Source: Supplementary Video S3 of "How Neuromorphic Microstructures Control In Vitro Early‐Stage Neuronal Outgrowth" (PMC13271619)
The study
The authors print arrays of tiny pillars imitating dendritic spines (thin, stubby or mushroom-shaped, at three densities) by two-photon polymerization, coat them with poly-L-lysine, and culture primary cortical neurons from 9-day chicken embryos on them.

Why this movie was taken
It is one of nine live recordings, one per shape and density. According to its caption it shows the high-density (0.28 structures/µm²) mushroom-shaped array, with heads wider than necks. Single brightfield panel, no fluorescent label or drug; grey levels report only optical contrast. The square dotted grid is the array; the surface around it has no pillars. It covers the first 24 h of culture in 73 frames; the frame interval is not stated (about 20 min if evenly spaced). There is no printed clock, and the scale bar's length is not given.

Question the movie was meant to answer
How do neurons, their neurites and growth cones behave on and around this array during the first day after seeding?

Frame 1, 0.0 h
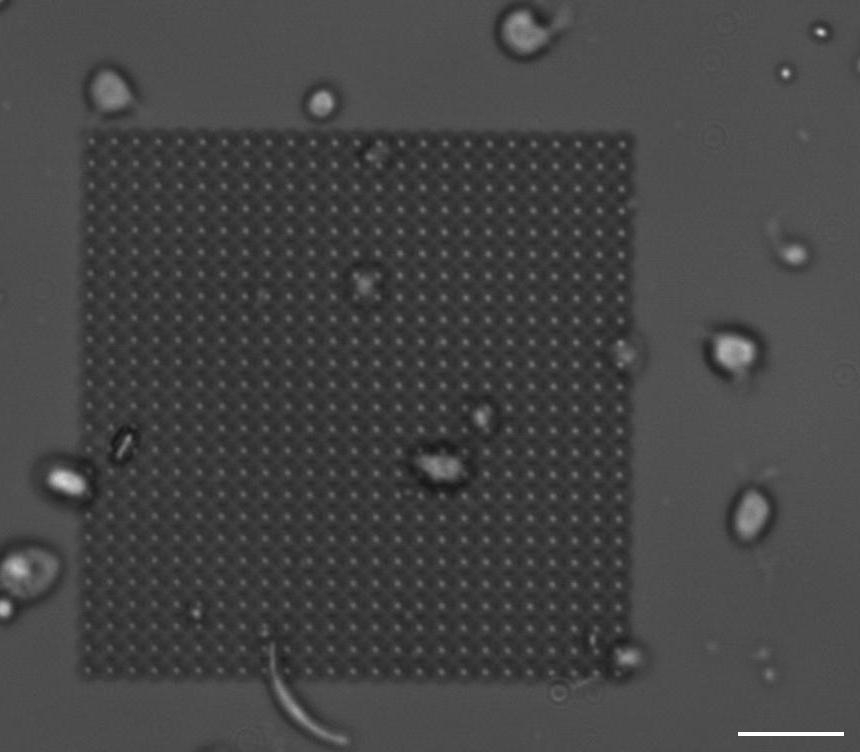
These are freshly dissociated chick cortical neurons, whose embryonic processes were largely sheared off during isolation, so each must rebuild its polarity. Normally, a cell body sticks to polylysine through its negatively charged surface. Actin-driven lamellipodia and filopodia then probe the surroundings, and microtubules invade some of these protrusions to make neurites tipped by growth cones; later, one usually becomes the axon. The mushroom pillars add spine-like topography to this adhesive chemistry. They may offer anchorage under their heads, or restrict contact to separate points, and the movie tests how that affects outgrowth compared with the surrounding flat surface.

At the start, the neurons appear settled but barely differentiated. Most somata are compact and refractile, with no long neurite clearly attached to a cell body. A few on the flat surface already carry short, faint protrusions, notably the one beyond the array's upper edge, which suggests that exploration has begun. Only a few cells or cell fragments lie on the pillars, and the larger one near the centre spans several spacings, so it probably rests on several heads at once. The smallest bright spheres are probably debris or dying cells. The curved filament crossing the lower edge has no visible soma, so I would not call it a neurite yet.

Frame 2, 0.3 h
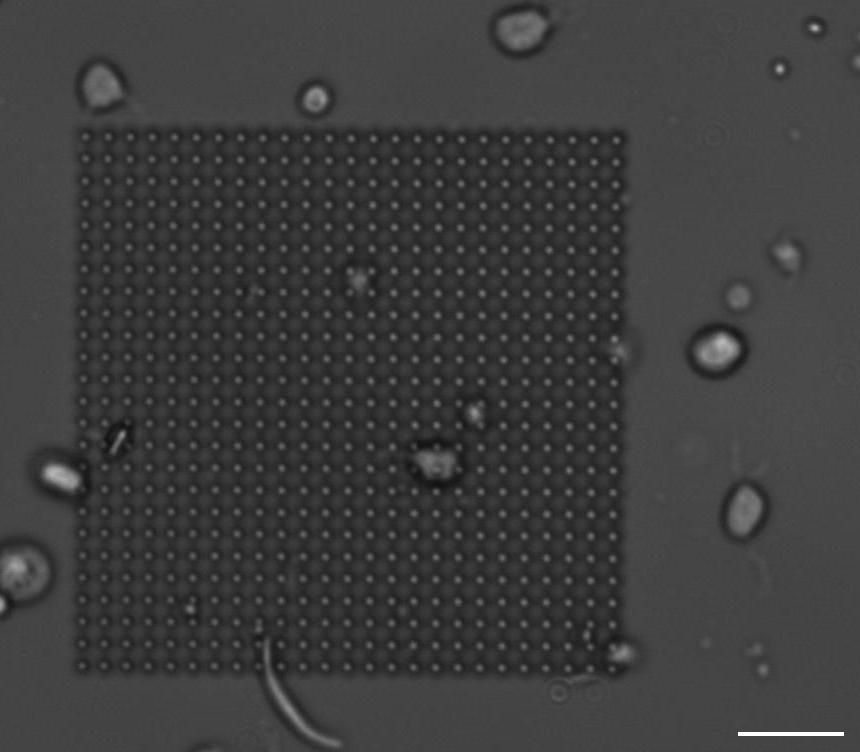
The neurons on the flat surface are testing contacts and reshaping their edges, while those on the pillars have barely moved. The oval neuron to the right of the array keeps its soma in place, and fine processes now show more clearly from both ends. These are probably filopodia or nascent neurites driven by actin polymerization, although a focus change may account for some of the added clarity. The neuron above it has shifted slightly toward the array and lost its blurred lower protrusion, so its attachment is probably still loose. The neuron beyond the upper edge has filled in its notch and broadened, with its side protrusion now fainter, consistent with cortical remodelling.

Attachment is still being sorted out: a small body near the array's upper edge is gone, while a round one has appeared on the right, probably newly settled. The larger cell on the pillars has become more compact and angular but stays put, perhaps held at several heads. The curved filament has not grown, supporting caution about calling it a neurite.

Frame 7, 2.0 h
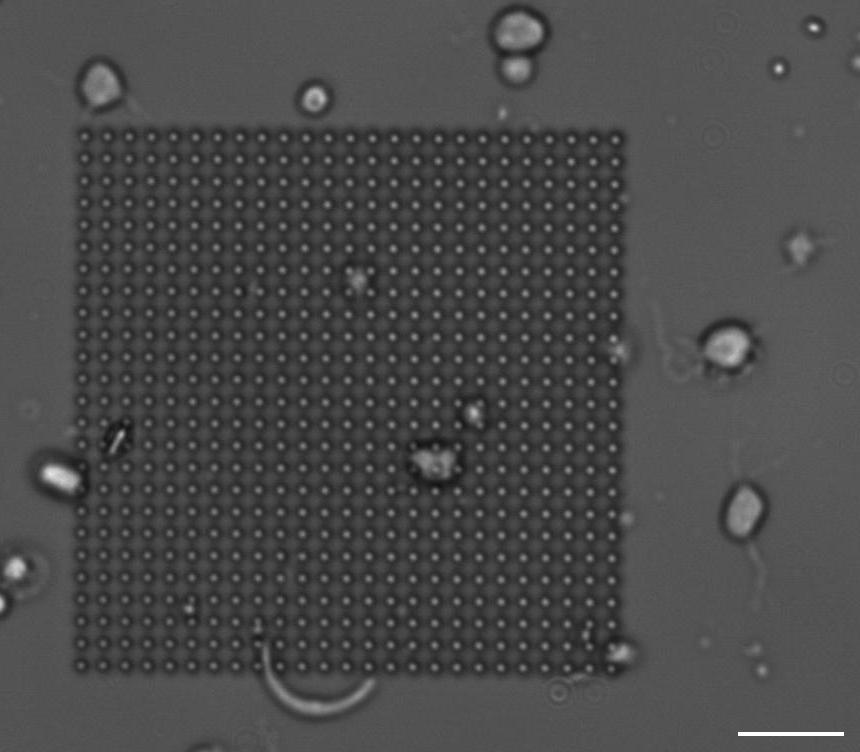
The neuron just right of the array is still multipolar, although one trial process has outgrown the rest. It first put out short spikes around its underside and flanks, then a tapered protrusion toward the array that splayed at its tip. By 2.0 h a long, faint process with a looped, veil-like base runs roughly parallel to the array edge without reaching it, while short spikes still ring the soma. It appeared within about 20 min, so it is probably actin-driven and not yet stabilized. The oval neuron below keeps its opposed processes, supporting real neurites over a focus effect, and its upper one spanned about half the gap to its neighbour at 1.7 h.

Adhesion and survival still vary. The round body on the right soon vanished, so it was not firmly attached, while another has abutted the neuron beyond the array's upper edge since 0.7 h. By then the large cell at the far left had collapsed to a bright core within a faint ring, probably dying. On the pillars, a very faint line reaches about three spacings from the central cell at 1.7 h and is bent at 2.0 h, perhaps a first neurite. The curved filament bends around its fixed end without clear lengthening, so it is flexible but not visibly growing.

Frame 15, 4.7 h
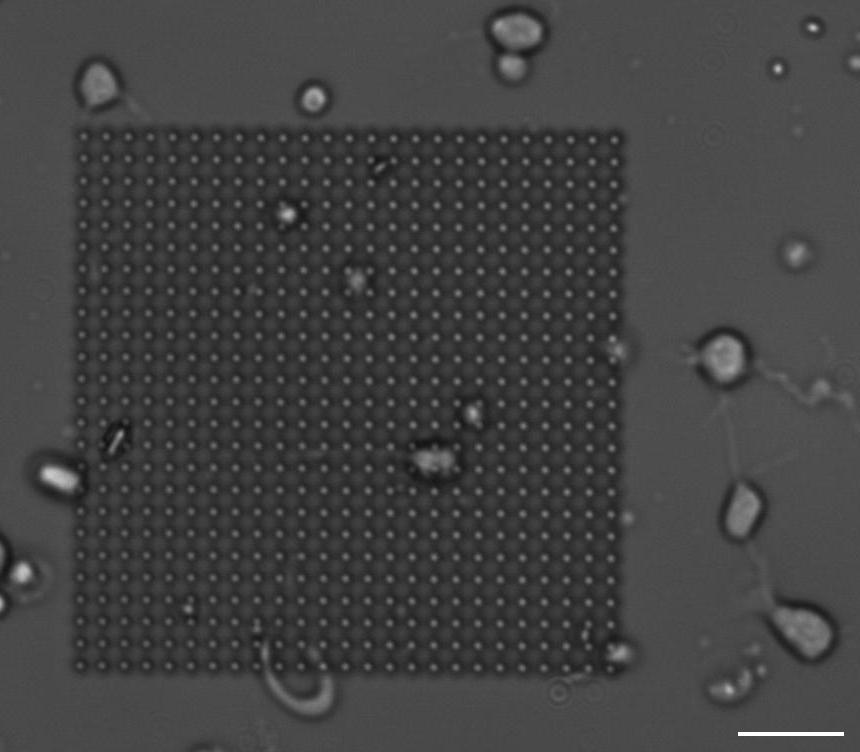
The neurons on the flat surface are now linking into a chain, while the upper one still tries and withdraws neurites. Its long process beside the array had shrunk to a short looped remnant by 2.3 h. A replacement with an irregular, probably growth-cone-like swelling appeared on its far side, then lay along the link below, and later swung outward again. Such rapid reversals suggest weak adhesion and microtubules not yet stabilized in one neurite, so polarity remains unsettled.

A thin, fairly straight strand has joined it to the oval neuron since 2.3 h. It lies where the oval neuron's upper process was already reaching across at 1.7 h, so that process probably completed the contact; a synapse cannot be inferred. A large round soma settled near the oval neuron's lower neurite by 2.7 h, met it through short processes by 3.0 h and was a teardrop pointing toward it by 3.3 h, suggesting contact-guided attachment. The small spiky cell farther up has rounded and lost its processes.

On the pillars, the central cell is growing a neurite. A faint line between two pillar rows, with a small swelling probably marking its growth cone, reaches about four spacings from the soma by 3.3 h and about five by 4.3 h.

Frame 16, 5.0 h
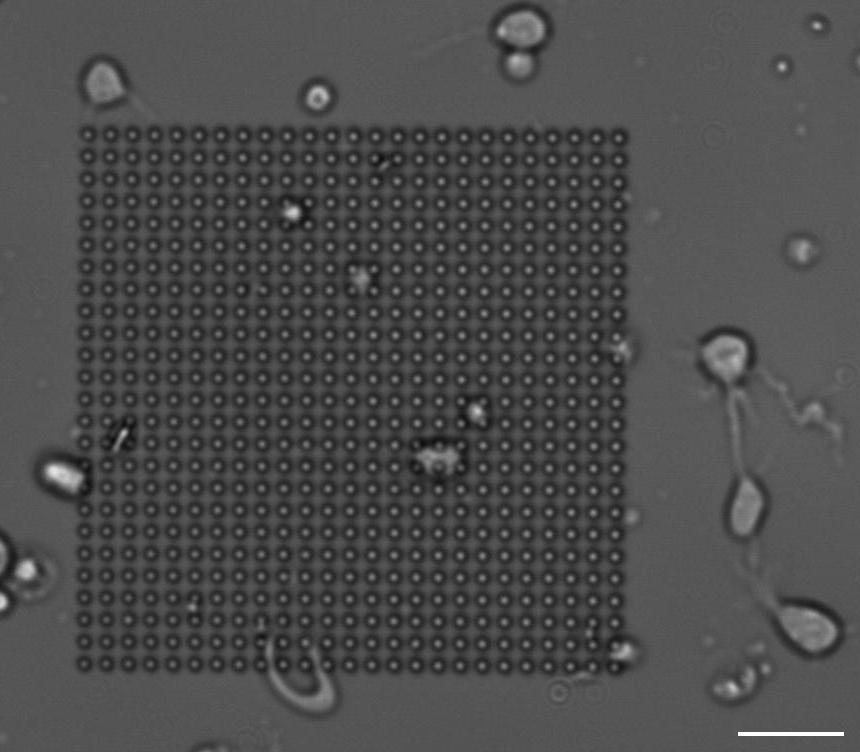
The chain of neurons beside the array is consolidating, as the link between the upper and oval neurons becomes a thicker, straight cable. The upper soma has gone from round to angular and tapers into the link, with small spikes at its base, and the oval soma is now spindle-shaped along the same axis. This suggests that the connection bears tension, probably from actomyosin pulling against adhesion, while microtubules and cytoplasm may be filling the strand. The focus has shifted, so some of the thickening may be optical, but the changes in soma shape are harder to explain that way. The somata have not moved closer, so the tension is balanced by their attachment.

The upper neuron's far-side process remains mobile, its swelling swinging back toward the chain. The neuron beyond the array's upper edge also shows a faint process running across the flat surface. The central cell on the pillars stays put while its neurite, still tipped by a swelling, lies straight between two rows and reaches about five and a half spacings. This is slow, directed outgrowth on the array itself, although its faintness leaves the height among the pillars unknown.

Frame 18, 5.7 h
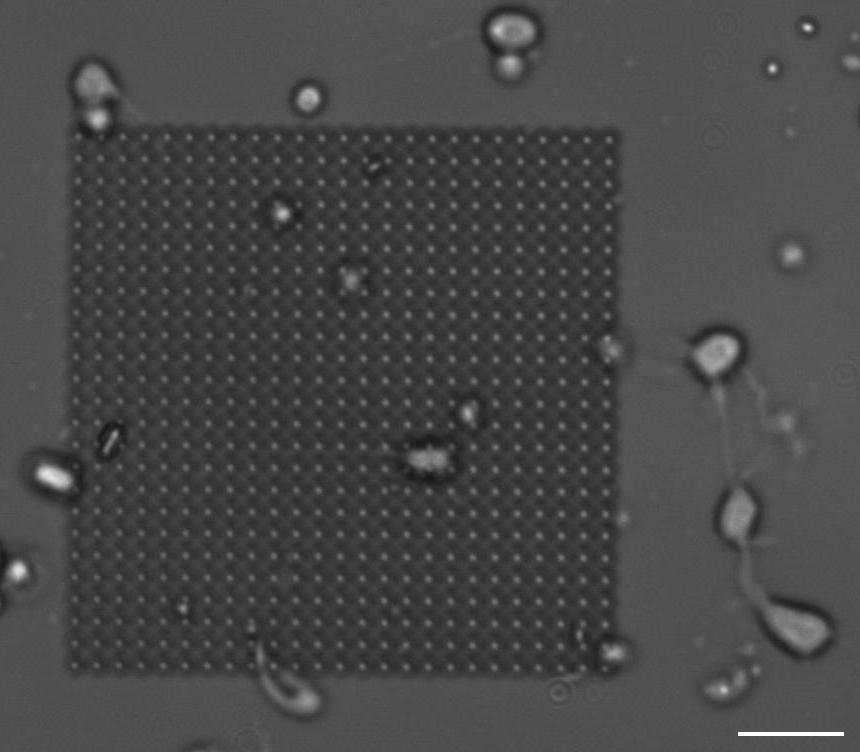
The chain beside the array is shifting its load from the upper link to the lower one, so I was premature in saying the upper cable was consolidating. By 5.3 h the oval soma had moved toward the large neuron below; the upper link thinned to a faint strand, while the lower one thickened, and by 5.7 h its two fine strands had become one smooth cable. Focus changed too, but the links changing in opposite ways argues for real remodelling. The oval soma then partly recoiled, leaving the upper gap slightly wider. This suggests an actomyosin tug-of-war, probably with cytoplasm and microtubules redistributing into the lower neurite.

Both neurons still probe: the oval soma bears a new fine side spike, and the upper one extends faint processes toward the array while its far-side process swings out and back.

A round body now abuts the neuron at the array's upper-left corner. The central cell's neurite holds its length of about five spacings between the same two rows despite the focus change, so growth has paused without withdrawal. The curved filament's free arm folds inward and its bend swells, more like a flexible, membrane-bound body held at one end than a stiff fibre; its identity stays open.

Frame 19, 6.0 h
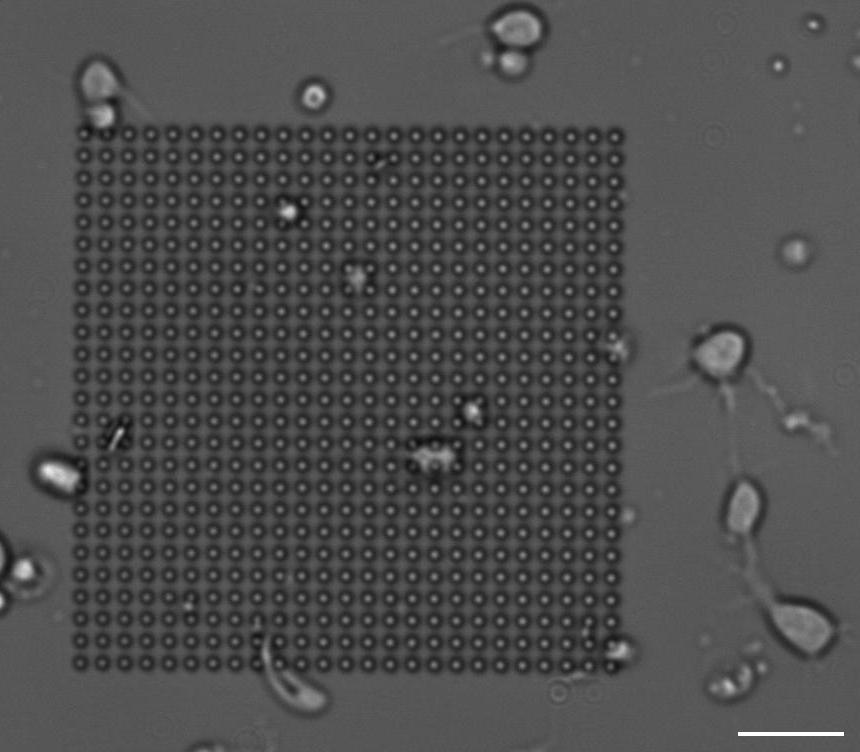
The upper neuron is now multipolar, holding its link to the oval neuron while exploring in two other directions. The process toward the array, only faintly suggested before, is now a distinct tapered strand that ends on flat surface short of the pillars. Its far-side process has swung outward again, and its irregular, probably growth-cone-like end reaches farther from the chain. Sharper focus explains some of the clarity, but not the outward shift. Competing actin-driven protrusions without a stable winner fit unsettled polarity.

The chain holds, but the lower link looks narrower and less uniform, with fine side filaments, so I overstated its fusion into one smooth cable. The oval soma has lost its side spike and moved little, suggesting tension is roughly balanced.

Beyond the upper edge, the neuron's soma now tapers into its faint process, supporting a true neurite. The central cell on the pillars has a jagged margin, perhaps contacts with individual heads or pillar optics, while its faint neurite remains along the row, about five spacings long. Unlike the upper neuron's swinging processes, it keeps one direction, as if the rows or a firmer adhesion steady it.

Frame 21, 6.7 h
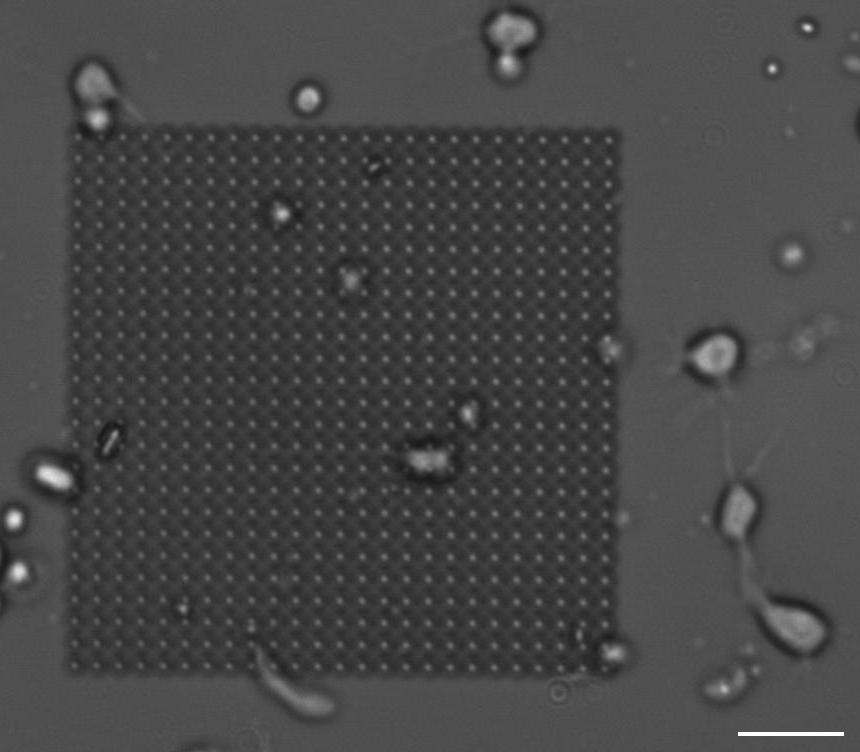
The oval neuron is swinging an existing side process away from the array while the upper neuron pulls back. By 6.3 h the oval soma had become angular, and the fine process at its upper end, which has come and gone at this corner since the start, stood out clearly; by 6.7 h it had swung to a steeper angle, diverging from the link. It is no longer than at its earlier maximum, so this is repeated actin-driven probing from one site, and microtubule entry cannot be judged.

Meanwhile, the upper neuron's thick base on the link gave way to short splayed spikes, leaving a thin strand, and its process toward the array shortened into fine, faint spikes. Its far-side process swung upward and its swollen end blurred while the nearby link stayed visible, so that end is probably lifted off the surface and poorly anchored. The lower link has lost its side filaments and broadens into the large soma, keeping the stronger connection there.

On the pillars, the central cell's margin smoothed as focus shifted, so its earlier jaggedness was probably largely pillar optics. Its neurite is still traceable for five to six spacings along the row, holding rather than advancing.

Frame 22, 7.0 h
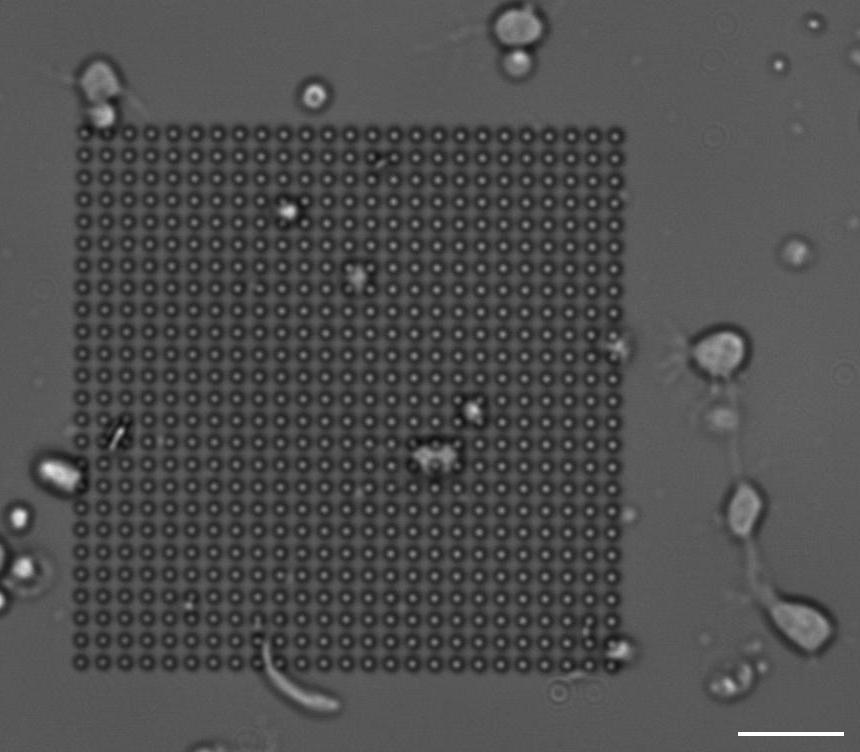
The upper neuron has swung its far-side process back against the chain and is probing toward the array again. The outward process is no longer seen there, and a blurred swelling now sits beside the link below the soma, probably the same mobile end swung back and shortened, though a drifting fragment is possible. The blur suggests it is still lifted off the surface. On the array-facing side, the soma has spread a fan of fine filaments, probably actin-rich filopodia, that stop short of the pillars.

The oval neuron's upper side process has faded to a faint trace while the thin link beside it remains visible. This recurring probe still has not become a lasting second direction of growth, although focus may hide part of it. The lower link is slimmer but intact, with fine side filaments back near the large soma, which looks more angular, as if under tension.

The upper-left neuron also shows a fine process on its outer side, opposite the steadier one that points toward the pillars. The central cell looks jagged again as focus shifts, which is pillar optics, but its neurite remains visible along the row, clearest near the soma.

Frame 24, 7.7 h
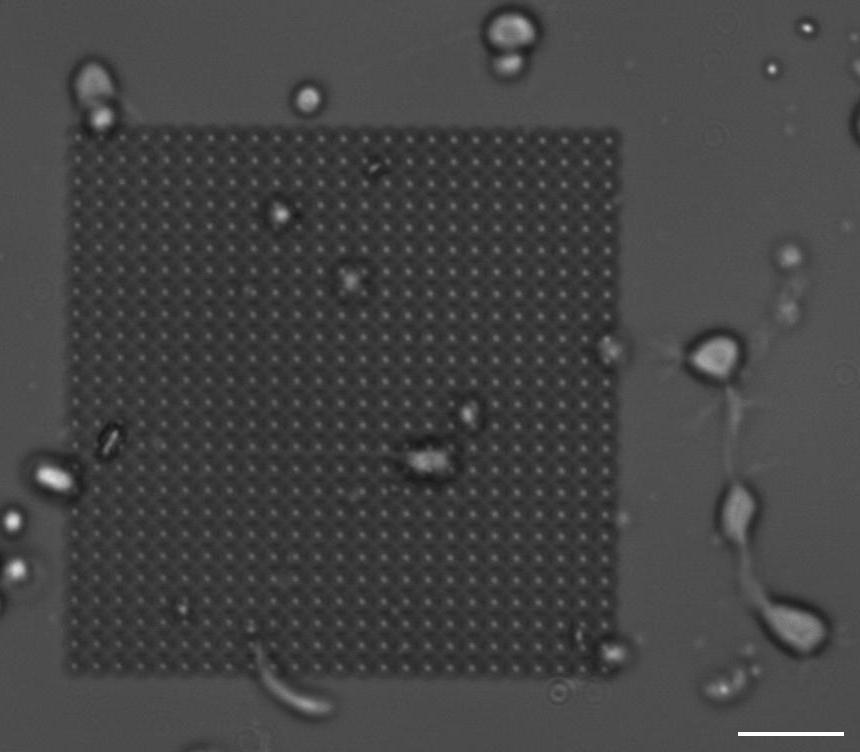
The upper neuron is rebuilding its side of the link while exploring outward again. By 7.3 h the swelling beside the link had gone and an irregular far-side process had reappeared, so the swelling was probably the same mobile end. By 7.7 h its blurred tip lies just below a round body, but its shaft is faint and contact is unproven.

At 7.3 h, fine filaments splayed from the thin link below the soma. By 7.7 h the upper half of that link is a thicker wedge with side filaments, narrowing toward the oval neuron, perhaps a growth-cone-like expansion using the existing strand as a track. Focus shifted, but this uneven thickening favours real remodelling. The soma points toward the array, with filopodia still short of it.

The oval neuron's recurring side process is visible again at its upper end. The lower link holds, now smoother. On the pillars, the central cell's neurite runs about six spacings along its row, far longer than the filopodia with which the upper neuron is testing the flat surface beside the array.

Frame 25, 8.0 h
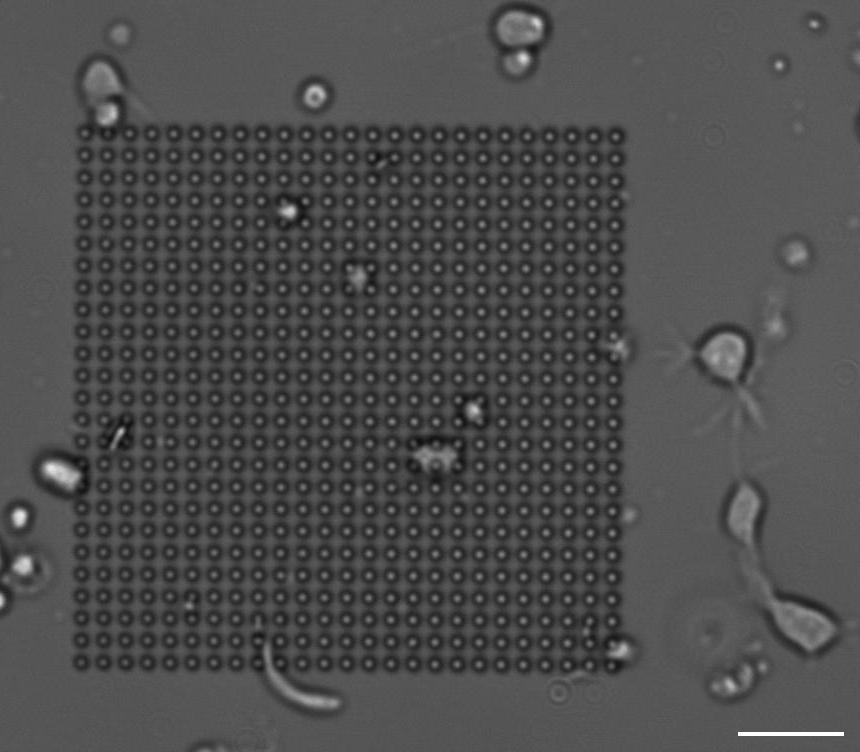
The upper neuron is splitting its growth again. The thick wedge that lay along the link at 7.7 h now diverges from it as a separate tapered process pointing away from the array, leaving only a faint strand running to the oval neuron. I therefore no longer think the wedge was using the strand as a stable track; it probably adhered only briefly before actin-driven protrusion, or slack after detachment, swung it aside. A third fine filament splays toward the array, and the filopodial fan on that side of the soma persists, still short of the pillars.

The far-side process has swung back toward the soma, and its blurred end is now clearly separated from the round body, so no lasting contact formed. The large lower soma has become more angular, with a fine spike at its outer end, while its link broadens unevenly near the soma, suggesting renewed edge remodelling under tension.

The central cell's jagged outline is pillar optics, but the faint straight line leaving it between two rows is not, because neighbouring lanes show none. Its neurite still holds about six spacings.

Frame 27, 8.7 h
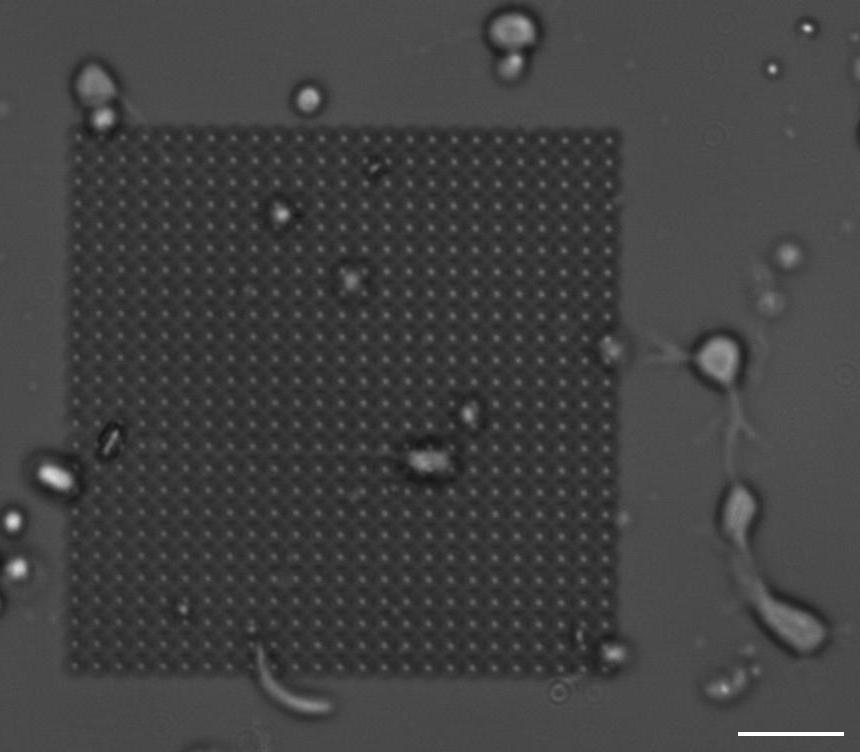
The upper neuron is folding its diverging growth back into the chain. By 8.3 h the separate process had rejoined the strand as one shaft with side branches, and by 8.7 h the strand runs more continuously to the oval neuron, with a branch point partway down. The split I described at 8.0 h was therefore brief; the process probably zippered back onto the strand by adhesion, while its free tips kept exploring.

On the array-facing side, the filopodial fan has given way to a forked process on a shared stalk, perhaps because some filaments persisted as others retracted. It still ends short of the pillars. The far-side process extended outward again by 8.3 h, but its end remains blurred and mobile, with no proven contact.

The lower link is broader and smoother, and the large soma has lost its corners and tapers into it, consistent with cytoplasm redistributing along the link, although defocus contributes. On the pillars, the central cell's neurite is brighter near the soma by 8.3 h, and at 8.7 h a faint signal lies ahead of its former tip, suggesting that it is advancing along the row again, though defocus leaves its end uncertain.

